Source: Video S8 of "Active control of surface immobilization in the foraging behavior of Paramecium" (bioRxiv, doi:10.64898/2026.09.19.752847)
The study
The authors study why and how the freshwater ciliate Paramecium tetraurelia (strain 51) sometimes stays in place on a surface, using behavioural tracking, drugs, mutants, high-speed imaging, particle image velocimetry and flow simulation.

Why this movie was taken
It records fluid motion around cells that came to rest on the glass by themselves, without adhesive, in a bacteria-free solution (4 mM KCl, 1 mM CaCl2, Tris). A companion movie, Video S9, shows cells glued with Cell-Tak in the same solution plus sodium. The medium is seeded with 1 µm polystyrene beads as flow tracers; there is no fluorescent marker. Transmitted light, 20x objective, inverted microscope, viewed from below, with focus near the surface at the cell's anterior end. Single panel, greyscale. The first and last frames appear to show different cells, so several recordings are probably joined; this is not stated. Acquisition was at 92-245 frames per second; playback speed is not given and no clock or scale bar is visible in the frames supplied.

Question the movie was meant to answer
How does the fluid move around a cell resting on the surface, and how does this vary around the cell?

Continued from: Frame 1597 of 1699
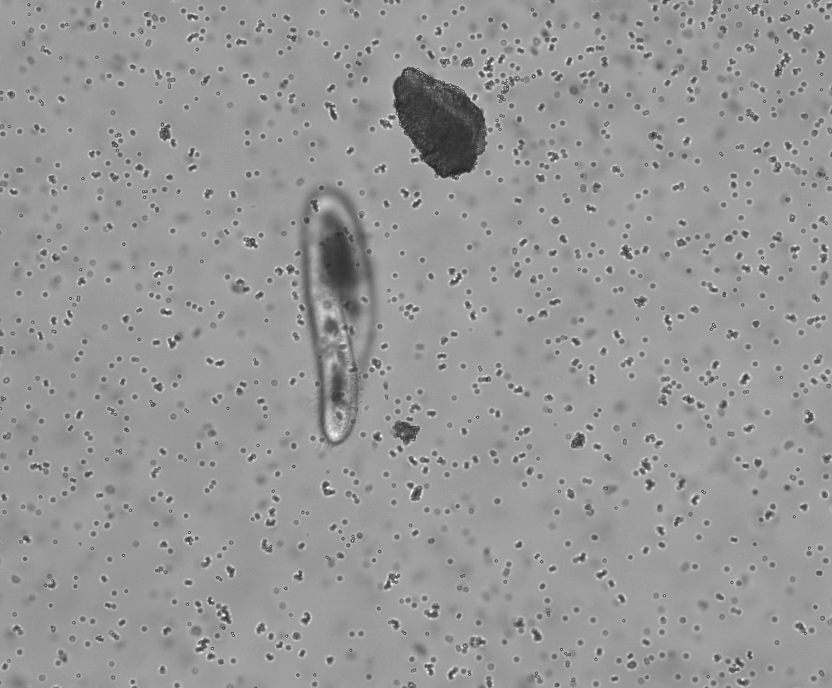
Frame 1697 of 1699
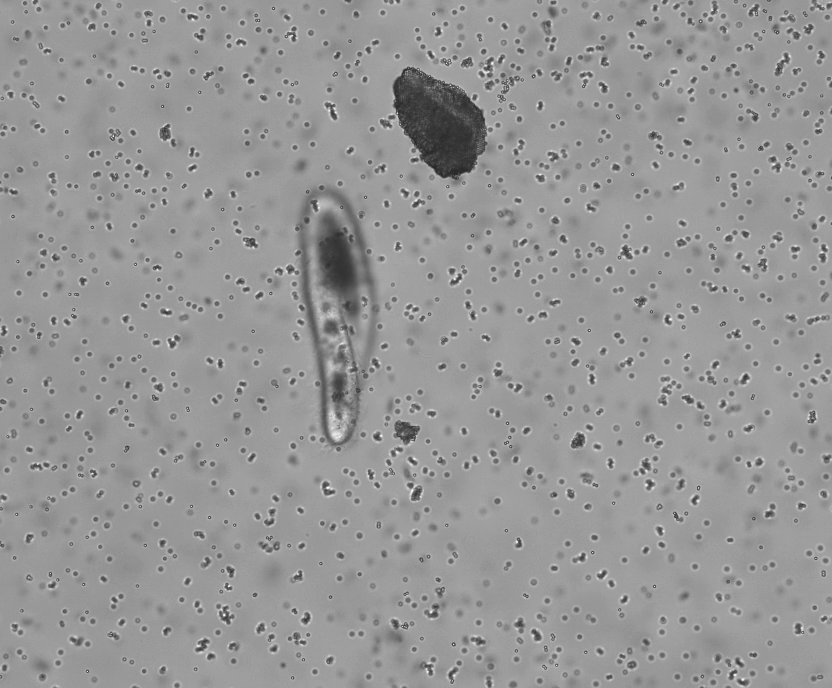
The third cell is still drawing water toward its anterior, here shown by a single clump. A loose bead clump starts a little over half a cell length ahead, on the bulging-flank side. It heads for the tip, and its last tracked step is about twice as long as the first two. I then lose it, so capture is not shown. This acceleration resembles the approach in the second cell and favours a ciliary pump near the front over background drift, although the clump may also have changed height.

Sharp beads along its route stay put, again as if settled or stuck. Meanwhile the stream off the bulging flank continues on its outward slant. Fine cilia stand out around the anterior tip but change between views, so they may contribute, with oral cilia on the bulging side probably doing more.

The tip holds, and the rear shifts only slightly. Across the three cells, resting looks like pumping in place: water is gathered at the anterior from ahead and from both sides, and thrown out mainly along one flank, probably the oral one.

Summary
A *Paramecium* moves by cilia pushing water backward. When the body does not advance, the same beat becomes a pump. The movie joins three cells, timed here by frame because no clock is visible.

The first cell (frames 1-658) lies fairly flat. Throughout, beads converge on its anterior and leave the rear half of its oral flank on an outward slant, slowing as they go.

The second cell (661-1171) is tilted, with its rear raised. Water converges on its anterior and leaves off the bead-lined flank and behind the tail. A clump accelerates about fivefold toward its anterior (981-1037).

The third cell (1174-1699), also tilted, gathers water at its anterior and expels it off its bulging flank; the opposite flank carries only a slow rearward drift.

No cell pauses, reverses its flow or detaches. One bead cluster lodges at the second cell's anterior (from about frame 900), but no ingestion is visible. Anterior cilia stand out as separate hairs yet change between views, so they are moving and may help to pump. Many sharp beads are stuck and do not measure the flow.

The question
Fluid moves from front to rear and is strongly one-sided. It approaches the anterior from ahead and from both sides, within about a cell length, and speeds up as it nears. It leaves mainly from the mid-to-rear part of one flank, probably the oral one, at about 45 degrees to the body axis, and turns further outward with distance. At half a cell length from the axis, this stream is more than ten times faster than flow on the other flank in the first and third cells. In the second cell the contrast is about three- to fivefold slightly farther out, and much water also leaves behind the tail. Outflow falls steeply with distance, probably because it spreads and the glass brakes it. Relative to the anterior, the stream lies on the same side in all three cells, as if each presents the same flank to the glass. The flow stays continuous, with only modest drifts in speed. In the glued cells of the companion movie water also runs from front to rear, so front-to-rear pumping by itself does not mark a cell that came to rest unaided. Unknown bead heights, uncertain oral sides and no time scale prevent absolute speeds or proof of which cilia drive it; beads nearest the strongest stream move too fast between views to follow.

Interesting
1. The rear may swing about a fixed anterior. Between frames 1 and 637 the first cell's posterior shifts by about a ninth of a body width toward the oral flank while its anterior holds; the third cell sways by about 5%. The hold may be mainly anterior. Moderate confidence, since slight roll could contribute. Imaging contacts by interference reflection, or pulling the rear with a micropipette, would test it.

2. The one-sided stream raises the possibility that beating itself helps hold the cell, by pressing it against the glass or by balancing thrust, rather than cilia simply sticking. Low confidence, because the movie shows flow, not force. Side-view imaging with three-dimensional bead tracking, and arresting the cilia of resting cells to see whether they let go, would test it.

3. Debris at the first cell's anterior and the rod beside the second resist the flow. Secreted material, perhaps discharged trichocysts, might tether them. Low confidence; attachment to the glass is equally possible. Lectin staining and trichocyst-discharge mutants could distinguish these.

